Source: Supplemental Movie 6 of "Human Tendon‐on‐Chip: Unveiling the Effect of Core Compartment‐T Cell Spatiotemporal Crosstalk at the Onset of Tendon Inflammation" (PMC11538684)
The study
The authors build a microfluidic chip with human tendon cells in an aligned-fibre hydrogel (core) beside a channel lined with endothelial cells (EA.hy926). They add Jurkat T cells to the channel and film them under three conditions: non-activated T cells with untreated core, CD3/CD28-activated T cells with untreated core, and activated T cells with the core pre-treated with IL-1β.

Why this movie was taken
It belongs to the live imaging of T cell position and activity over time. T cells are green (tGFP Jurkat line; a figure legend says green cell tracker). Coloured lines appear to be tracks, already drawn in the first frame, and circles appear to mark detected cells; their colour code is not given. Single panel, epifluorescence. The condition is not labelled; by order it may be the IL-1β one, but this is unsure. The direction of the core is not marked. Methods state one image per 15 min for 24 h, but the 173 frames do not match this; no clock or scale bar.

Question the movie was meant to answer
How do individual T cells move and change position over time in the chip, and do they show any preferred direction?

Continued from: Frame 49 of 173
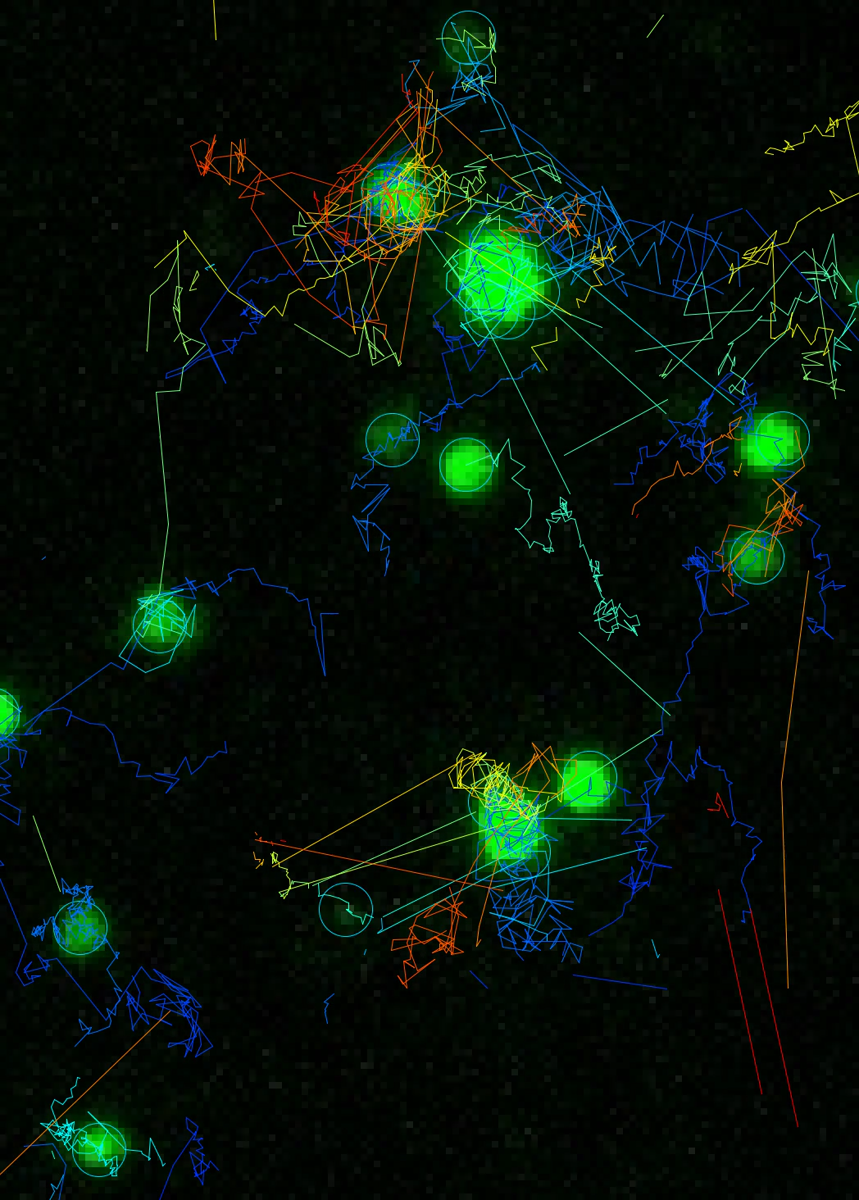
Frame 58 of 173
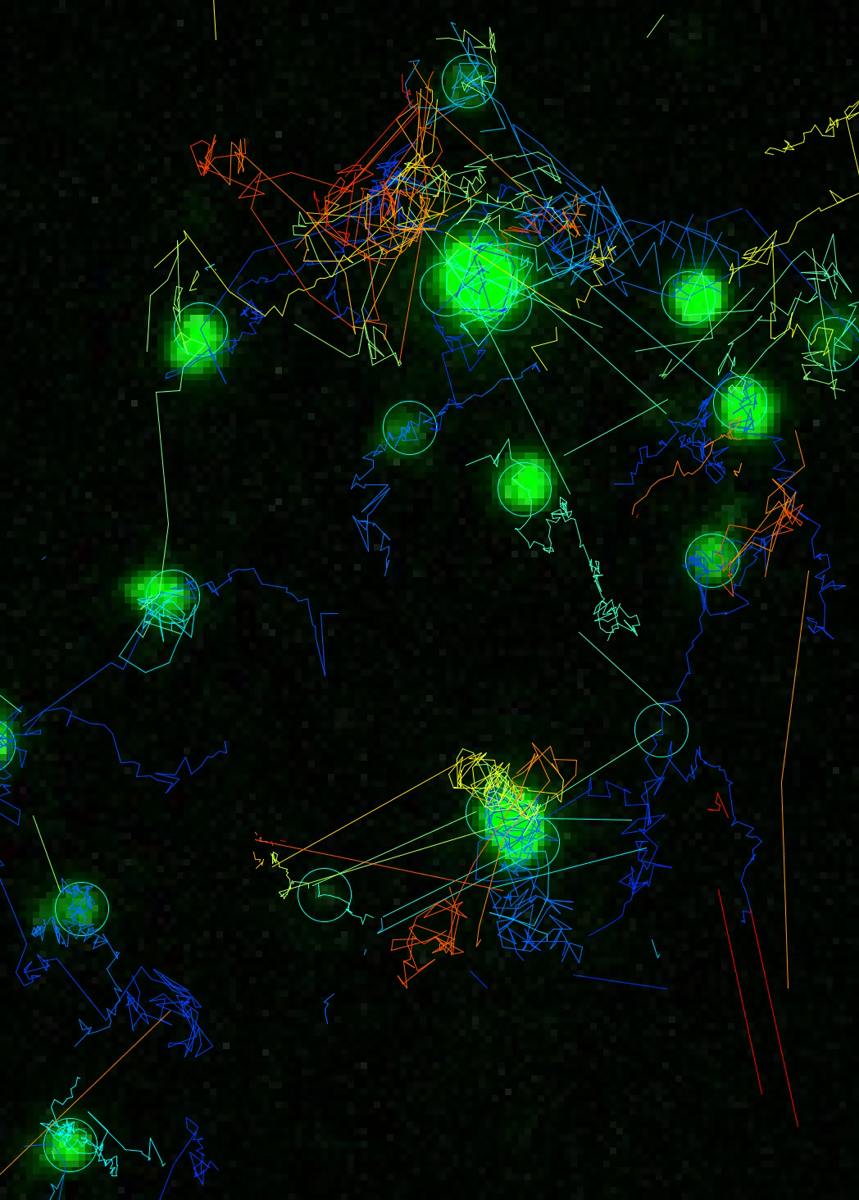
Two T cells have switched from local probing to fast travel, on different headings. The smaller cell of the lower pair leaves the oval mass, so their renewed contact again failed to hold. A similarly bright, compact cell, very probably the same one, then crosses several cell diameters upward, slows beside the cell recently released from the clump, and moves on toward the right-margin cells. That brief encounter looks more like passing contact than stable adhesion. The upper-left cell first elongates, then speeds away from the clump and curves downward, rounding up as it goes.

Bursts like these could be crawling after weak adhesions release, or loosely held cells carried by local fluid. The elongation favours crawling in the upper-left cell; the traveller's round shape leaves its case open. Slow neighbours and the diverging paths argue against stage drift or one uniform current.

Some straight track segments line up with the traveller's route, so my mislink caution was too broad: at least some probably record real fast movement.

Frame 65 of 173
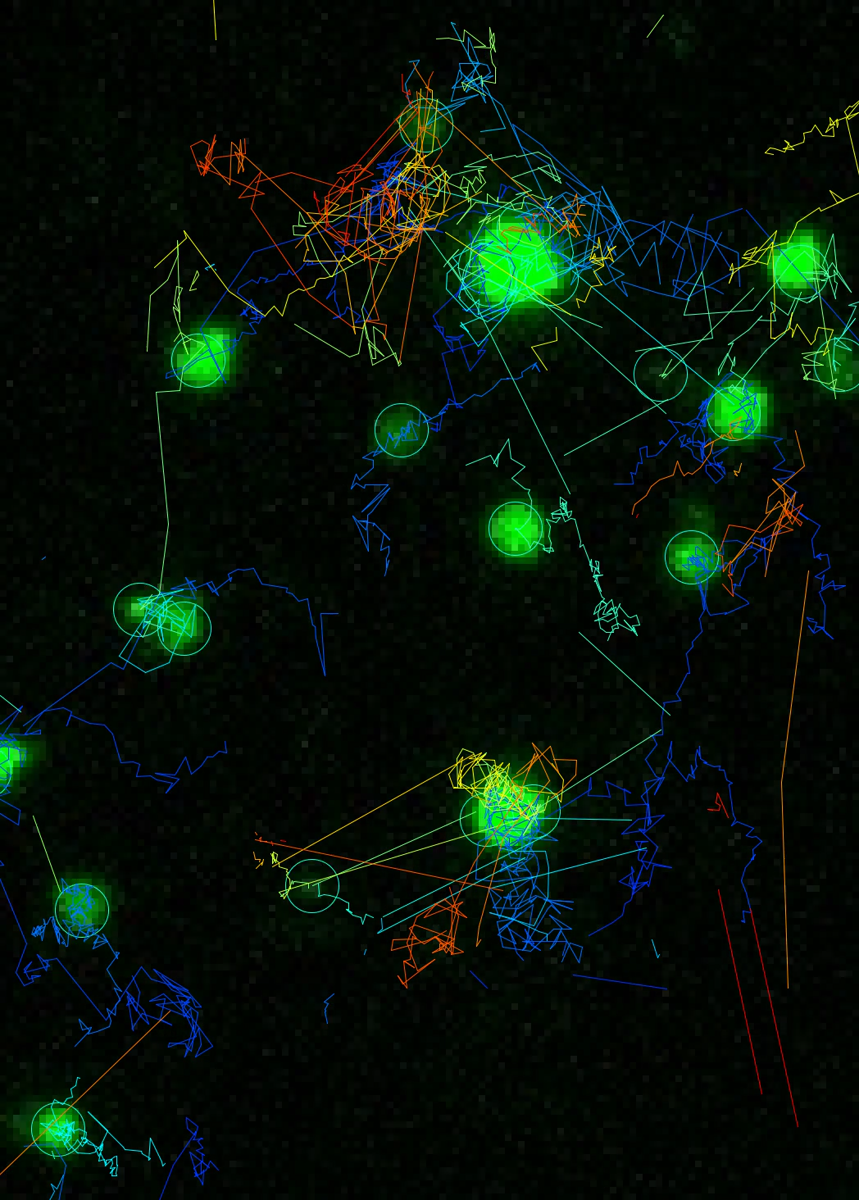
The T cells have mostly dropped back from fast travel to local probing. The upper-left cell, which had just sped away from the clump, now steps back and forth with little net progress, so its burst did not become sustained migration. Of the two bright cells near the right margin, the upper one still covers ground: it hesitates, advances toward the margin in steps, then slips slightly back, while its lower neighbour briefly elongates and rounds up almost in place.

The cell released from the clump creeps steadily downward, and the clump shifts sideways late, its outline becoming uneven, probably as its members rearrange. The middle-left cell stays at its spot but keeps switching between compact, ring-like and crescent shapes, so it is actively reshaping without migrating. These differing paths weaken the upward bias and suggest it was temporary.

Some detection circles enclose almost no visible signal, and both the middle-left and the elongated right-hand cell at times receive two, so some linked steps may not represent real migration.

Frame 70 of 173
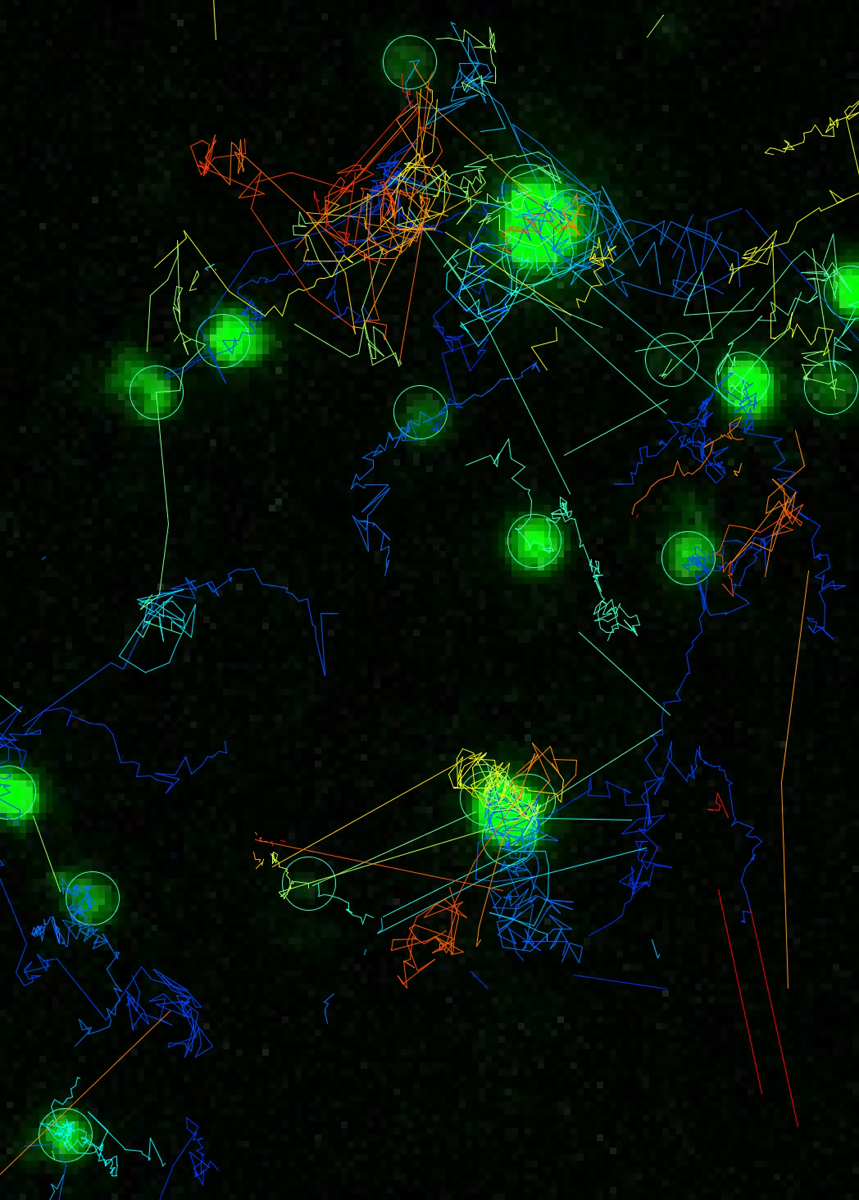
The middle-left T cell, long confined to one spot, has suddenly relocated. It leaves its site and crosses nearly two, then three cell diameters upward in consecutive frames, whereas most moves here are under half a diameter per frame. It stops beside the upper-left T cell, still crescent-shaped around its dark centre and no dimmer than before, so it is the same cell and it survived the trip in one piece. It probably lost its grip on the substrate and was carried by local fluid, though a very fast burst of crawling cannot be ruled out. Nearby cells make only small moves, which argues against stage drift. The path matches a straight track segment, so this link records real movement.

The clump shifts obliquely upward and regains a rounder outline, probably as its members repack. The upper right-margin cell reaches the field boundary, the dim top cell climbs, and the cell released from the clump creeps downward. Headings remain mixed.

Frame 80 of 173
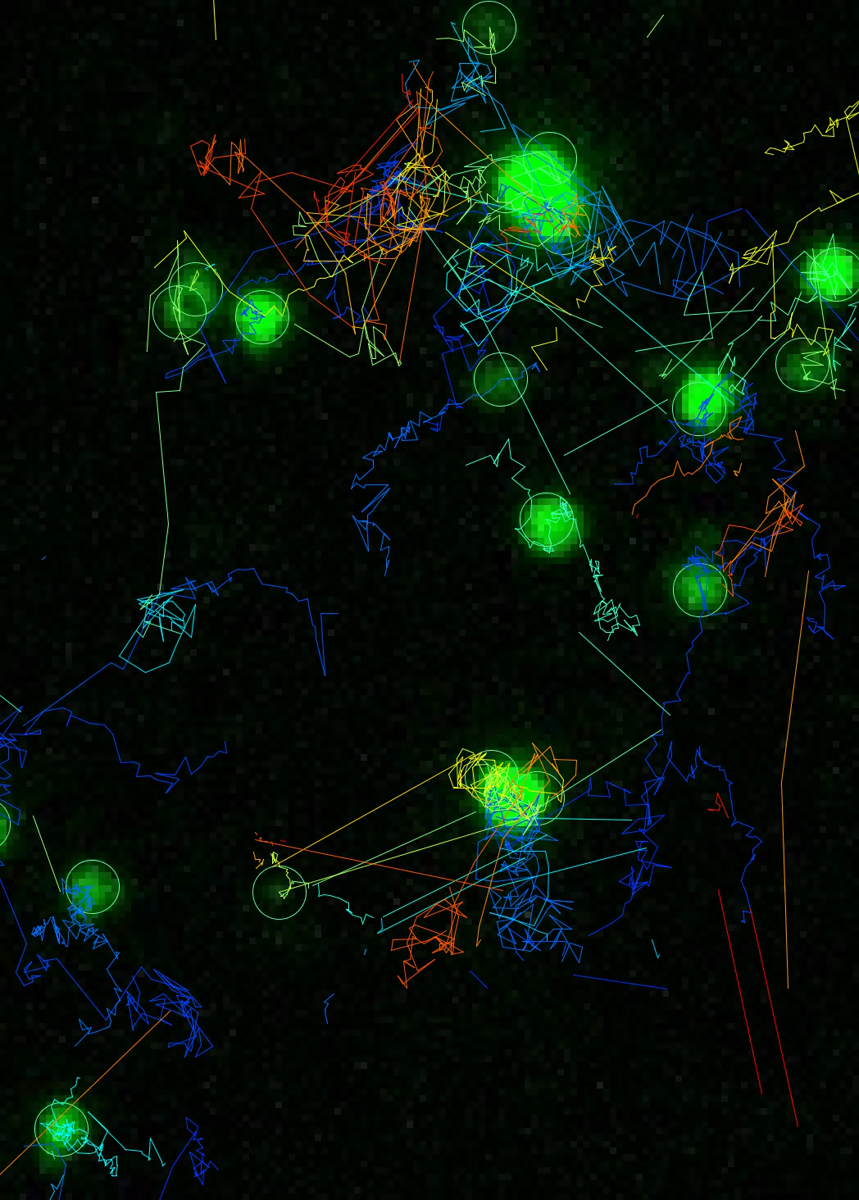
The T cells are mostly back to slow, adhesive-looking crawling with turns. The relocated middle-left cell takes one last step upward and touches the upper-left cell, then slows and climbs gradually beside it. It now shows most clearly as a ring around a dark centre, probably its nucleus or a large vacuole. This fits a cell regaining its grip after being carried, or continuing by crawling. The upper-left cell moves off slightly toward the clump, so the contact loosens.

The dim central cell makes the most sustained advance, moving obliquely upward in small, same-direction steps, as if keeping a stable polarity. The cell released from the clump reverses its descent and climbs, while its lower-right neighbour descends. At the right margin, the upper cell moves back inward and the lower one turns toward the interior. The left-edge cell slides almost completely out of the field.

The clump rises, lengthening and rounding as its members probably rearrange. An upward component thus returns in most cells, so calling it temporary was premature; slight drift or convection remains possible.

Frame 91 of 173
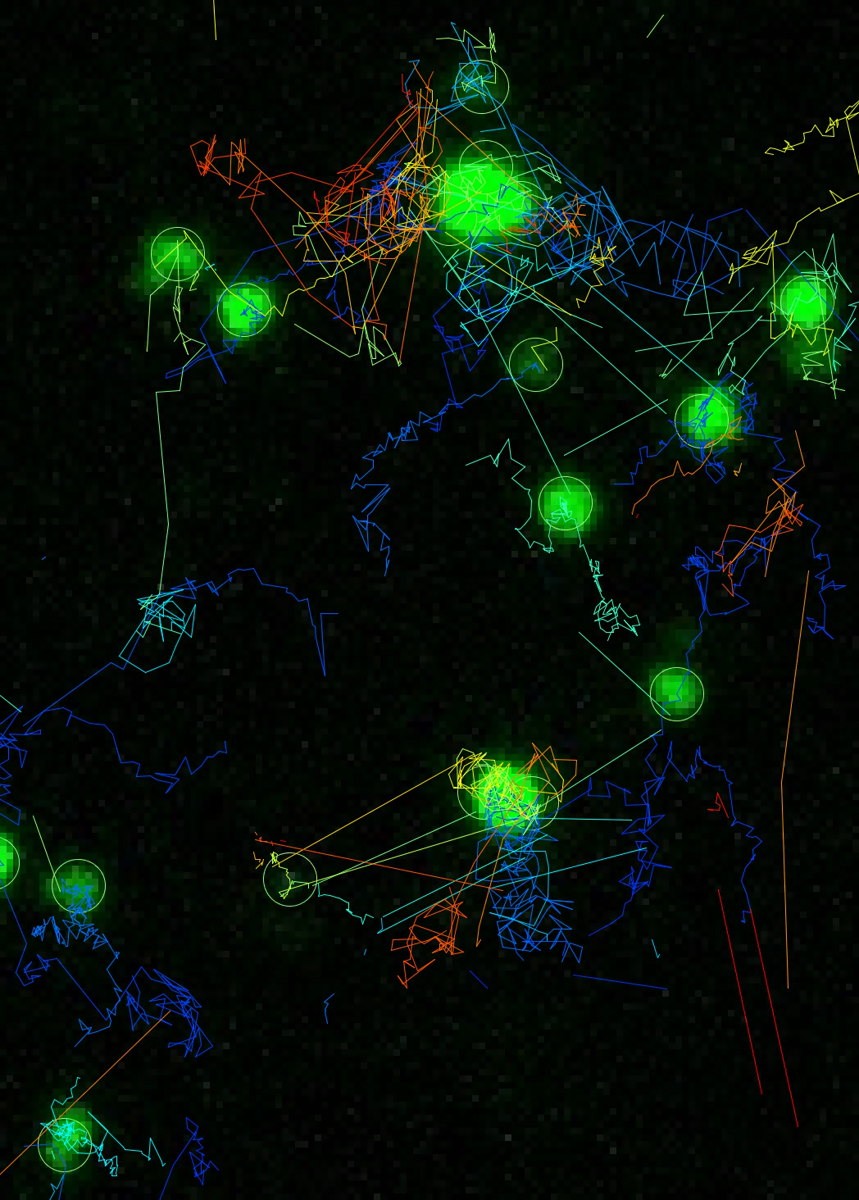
The most persistent migrant is now the T cell below and to the right of the one released from the clump. It descends about two cell diameters in small, same-direction steps without reversing. That steadiness fits crawling with stable polarity better than release into flow. A faint body above it could be a trailing rear or a second, out-of-focus cell.

The clump moves sideways toward the upper-left cell and becomes broader, as if its members are still repacking, while the dim top cell comes down toward it. The ring-shaped middle-left cell dips until it touches the upper-left cell, then springs back upward in one step. Another brief approach thus fails to hold. The upper right-margin cell moves inward and down until it overlaps its dim neighbour.

The lowest left cell hardly moves but lengthens and begins to show two lobes, with no gain in signal. That could be the start of division or just a change of shape. The oval mass barely moves. Downward and sideways moves now outnumber climbs, so the upward bias has faded again, which argues against a constant drift or a lasting directional cue.

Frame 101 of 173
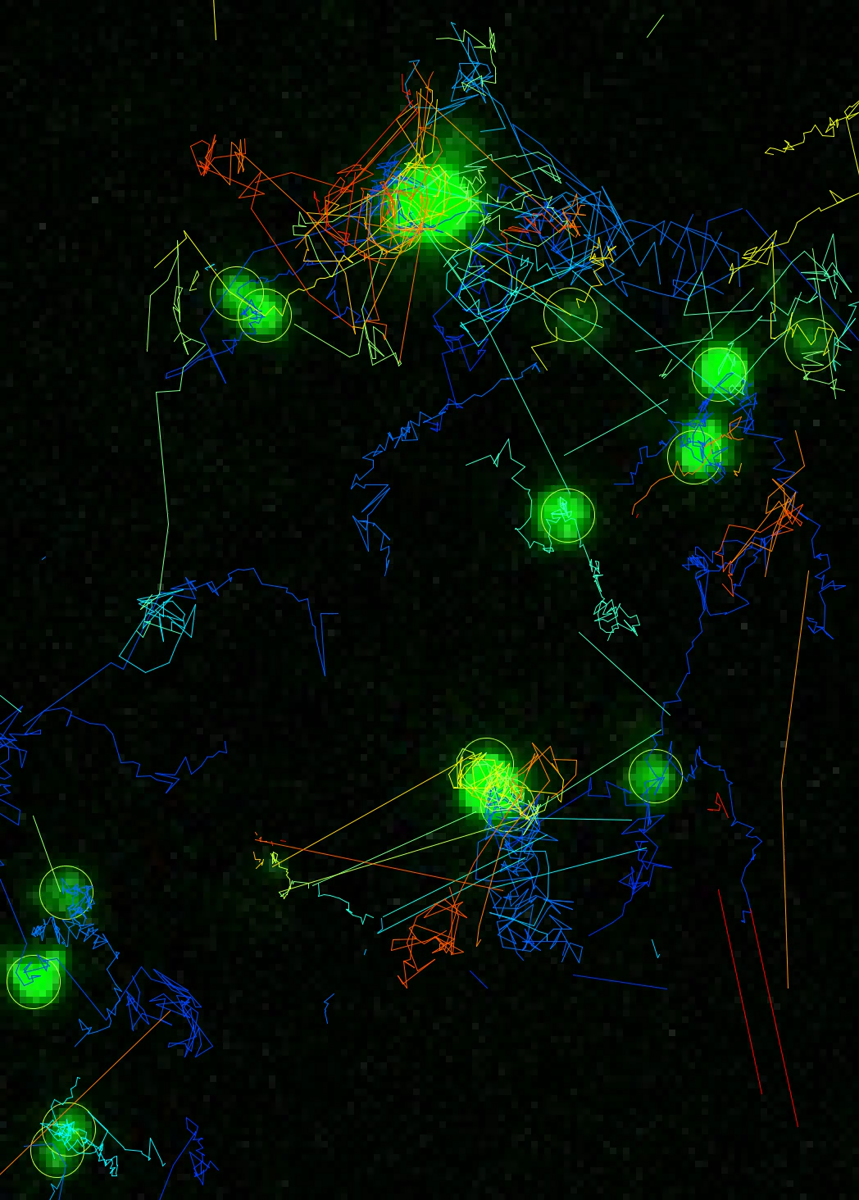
Two neighbouring T cells now part in very different ways. The ring-shaped middle-left cell swings ever more widely, dropping below the upper-left cell and rising again. In a single frame it is gone from there, and a crescent-shaped cell, very probably the same one, shows about four diameters away at the upper edge; one frame later that is gone too. It was probably barely attached and swept off by fluid. The upper-left cell stays behind and, already lengthening before this departure, pinches into two lobes. The signal at the site drops to about that of one cell, so the second lobe is not the departed neighbour. The upper-left cell is probably dividing, though no DNA or spindle label confirms it.

The upper right-margin cell leaves its dim neighbour behind, so their overlap was only passing. It descends inward in consistent steps, as a polarised crawler would, until it nearly touches the lower bright cell.

By contrast, a bright cell at the left edge, probably the earlier left-edge crawler, comes back into view by jumping almost two cell diameters downward, then nearly stops. The persistent descender continues, but in spurts. The clump creeps sideways and the dim central cell climbs, so there is still no common heading.

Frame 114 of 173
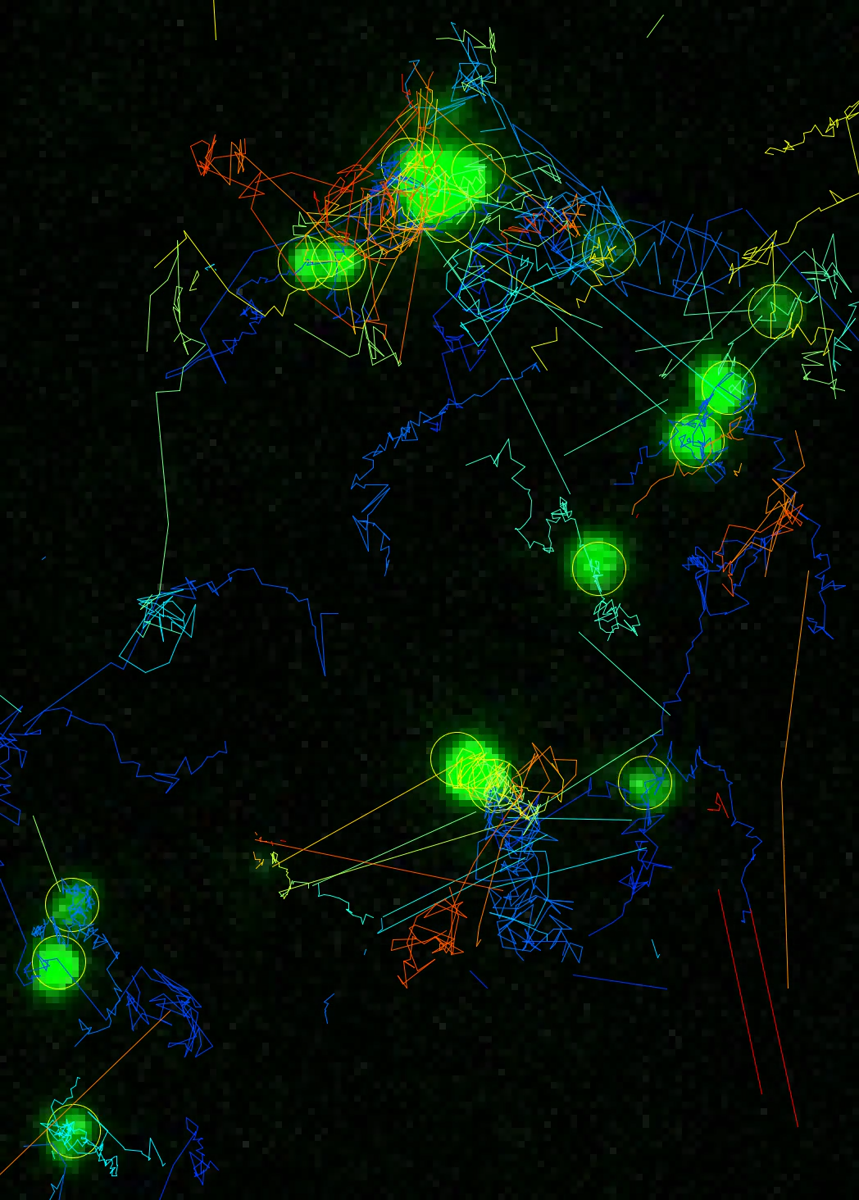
The T cells are now mostly crawling into closer contact, and some contacts hold. The two-lobed upper-left cell travels about one and a half cell diameters toward the large clump. Its lobes are now about equally bright and stay joined as their shared axis swings from oblique to level, with no change in total signal. That supports a recent division whose daughters have not yet let go; one pinched, polarised cell remains possible. The clump shifts only slightly and broadens.

Near the right margin, the two bright cells close their gap and remain touching, while their dim neighbour creeps inward. At the left edge, the bright cell first steps outward, then turns back until it nearly meets the dim one.

Others go their own way. The dim central cell keeps climbing, the cell released from the clump descends in steps, and the persistent descender drops about one diameter, then springs back, ending its long run. These opposing paths favour local encounters, or chance meetings, over one field-wide cue.

